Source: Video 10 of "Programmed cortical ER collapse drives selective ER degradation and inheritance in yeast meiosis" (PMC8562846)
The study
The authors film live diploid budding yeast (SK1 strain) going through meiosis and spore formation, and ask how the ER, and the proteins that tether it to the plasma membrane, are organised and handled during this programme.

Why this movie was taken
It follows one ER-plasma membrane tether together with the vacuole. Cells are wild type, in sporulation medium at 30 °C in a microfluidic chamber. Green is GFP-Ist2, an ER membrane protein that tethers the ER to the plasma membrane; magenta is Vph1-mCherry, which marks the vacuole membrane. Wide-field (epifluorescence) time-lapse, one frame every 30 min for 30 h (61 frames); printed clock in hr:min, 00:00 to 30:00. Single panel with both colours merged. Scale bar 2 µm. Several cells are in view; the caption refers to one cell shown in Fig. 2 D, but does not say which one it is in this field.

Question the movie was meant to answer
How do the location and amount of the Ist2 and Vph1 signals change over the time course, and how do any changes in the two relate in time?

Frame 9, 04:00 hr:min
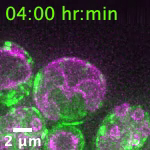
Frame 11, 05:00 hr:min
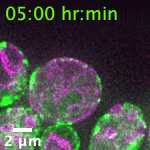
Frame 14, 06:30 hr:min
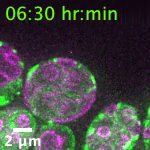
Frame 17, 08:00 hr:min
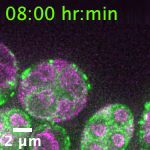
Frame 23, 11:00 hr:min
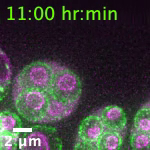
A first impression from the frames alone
Spores seem to hold an internal Ist2 pool and outline before the mother cortex loses its tether, and the pool may then move to the spore cortex. Frames: from 06:30 faint Ist2 lines divide the cell into about four territories while bright cortical bars persist. A compact Ist2-rich, Vph1-poor patch sits beside the upper-right spore vacuole on the side facing the ascus centre. It is still there after the cortical loss at 08:30, and a distinct spore rim becomes clear around 10:00 to 11:00. Knowledge: Ist2 is mainly a cortical ER tether, so an internal pool is unexpected. Inference: perinuclear or collapsed ER carrying Ist2 may enter the spore and re-tether at the new plasma membrane, while most mother tether is left outside. The alternative is new synthesis, or mother cytoplasm squeezed between spores.

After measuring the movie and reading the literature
Spores gain their own tether before mother's goes
In the followed cell, young spores are already outlined by the membrane-tether protein Ist2 one to two hours before the mother cell loses hers, but the supposed inner store that later moves outward is mostly a colour-mixing effect, and the early outlines match published work.

First, what could not be tested: no Ist2 movie here carries a spore-membrane marker or a label separating old from new Ist2. The proposed movement of a pool is therefore untested, and the one indirect test, rim gain with core loss, came out against it.

When yeast makes spores it builds four new plasma membranes inside the mother. The source paper stresses that Ist2, which ties the ER to the plasma membrane, stays on the old cortex and is destroyed when the mother vacuole bursts. The first reader saw Ist2 around and inside forming spores before that burst.

The outlines are real in 3 of 3 spores fitted in the central cell. A circle search gives at most 17.5 units before 06:30; two spores pass at 06:30 (31 and 23) and the third clearly by 07:30, while cortical bars remain until 08:00. The upper-right circle drifts steadily into the rim seen after 10:00; the lower-left one is less stable. A neighbour does the same by eye. In V11 the one followed cell has a ring with ER lumen about three hours before visible cortical loss. In V7 only 1 of 4 nuclei in the profiled cell is clearly ringed before loss, so the timing is not shown for every spore. Tcb3 looks similar by eye.

The patch is weaker. At its Vph1-poor spot Ist2 is at the 68th-73rd percentile before lysis and near the median after; Vph1 is at the 1st-4th. Real green excess lies beside it, at spore junctions and the rim. Rim and core rise together at lysis. Evidence on Ist2 around the nucleus is mixed: absent in 3 of 4 V7 nuclei, bright over the fourth; low or flat on three V11 nuclear rings and rising on two. A perinuclear pool is not excluded.

The best explanation is that Ist2-bearing ER contacts the growing prospore membrane while the old cortex keeps its own. The location rests on another paper with a membrane marker, which found Ist2, Tcb1 and Tcb3 along the forming prospore membrane and disturbed placement without Vps13 or its adaptors. The source's Fig. 2D shows this very cell with dim outlines 30 min before lysis, without comment in the passages I read.

Whether spore Ist2 is old or newly made is open; late synthesis of ER proteins is documented. What remains new is small: in the few cells examined, two Ist2 populations overlap for one to three hours and only the outer is lost.

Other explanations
1. A perinuclear or collapsed-ER Ist2 pool enters the spore and re-tethers (first reader). Deciding test (old/new label) cannot be run. For: Ist2 is an ER protein; collapsed ER is inherited by spores. Evidence on a perinuclear pool is mixed: around V11 nuclear-type HDEL rings, Ist2 is low at the ring in frames 18-19 (55-64), flat in 20, but rises to or with it in 16 and 21. In V7, 3 of 4 left-cell nuclei lack a nuclear-edge peak; the fourth, near (58-62,107), has bright green over the nucleus itself in frames 40-55 (up to 181), unexplained. Against: rim is present as early as the patch, and no core-to-rim transfer. About 15% as the main source through a visible pool; delivery of dim old Ist2 remains open.
2. New Ist2 synthesis in spores. For: late synthesis of most ER proteins and of Rtn1-GFP. Against: not tested for Ist2; must begin before lysis to explain the rim. Compatible with the best explanation; origin is undecided.
3. Mother cytoplasm or ER squeezed between spores and vacuole lobes. For: spore junctions are brightest, and planes may be overlaid. Against: closed circles, UR tracking into the later rim. Likely contributes to the patch; about 10% as the whole cause of the outlines.
4. Crosstalk or display. Outlines: crosstalk not supported. Patch: a hue effect is largely accepted.
5. Free GFP released at lysis. Fits the diffuse rise from frame 18, cannot explain frames 14-17.

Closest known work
Nearest: PMC8372973 (PLoS Genet 2021; opened by keyword). Same: Ist2, Tcb3 and Tcb1 lie close to the prospore membrane in wild type during its formation; split-GFP supports ER-prospore membrane contact; Ist2 placement is disturbed in spo71, spo73 and vps13 mutants. Differs: snapshots with a marker; in the passages read, no timing against mother vacuole lysis. Left as new: only the live order (1-2 h overlap of old and new Ist2) in few cells.
PMC10890087 (opened by keyword): review that restates the contact sites.
PMC8562846 (source, opened): its figure shows the outlines, the passages read do not discuss them.
PMC13720134 (opened by keyword): no Ist2 match.
PMC6711709, PMC3392263: search hits only.
PMC2168413: not in the open collection.

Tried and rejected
Circle search on frames 9-13 as its own chance level (9.1-17.5), which leaves UL unproven at frames 14-15. In V11 frames 6-12 the search locks onto the mother cortex at the smallest radius (contrast 35-80), so it is not specific when a cortex is in range; the V11 call at frame 18 therefore also rests on the images. The V11 Gini measure was contaminated by neighbours and not used. Core-to-rim transfer: not seen. Perinuclear Ist2: mixed. The V7 radial profile misses off-centre rings, so its flat nuclei are weak negatives. V2 and V4 inspected by eye only. No further tests were possible within the call limit.

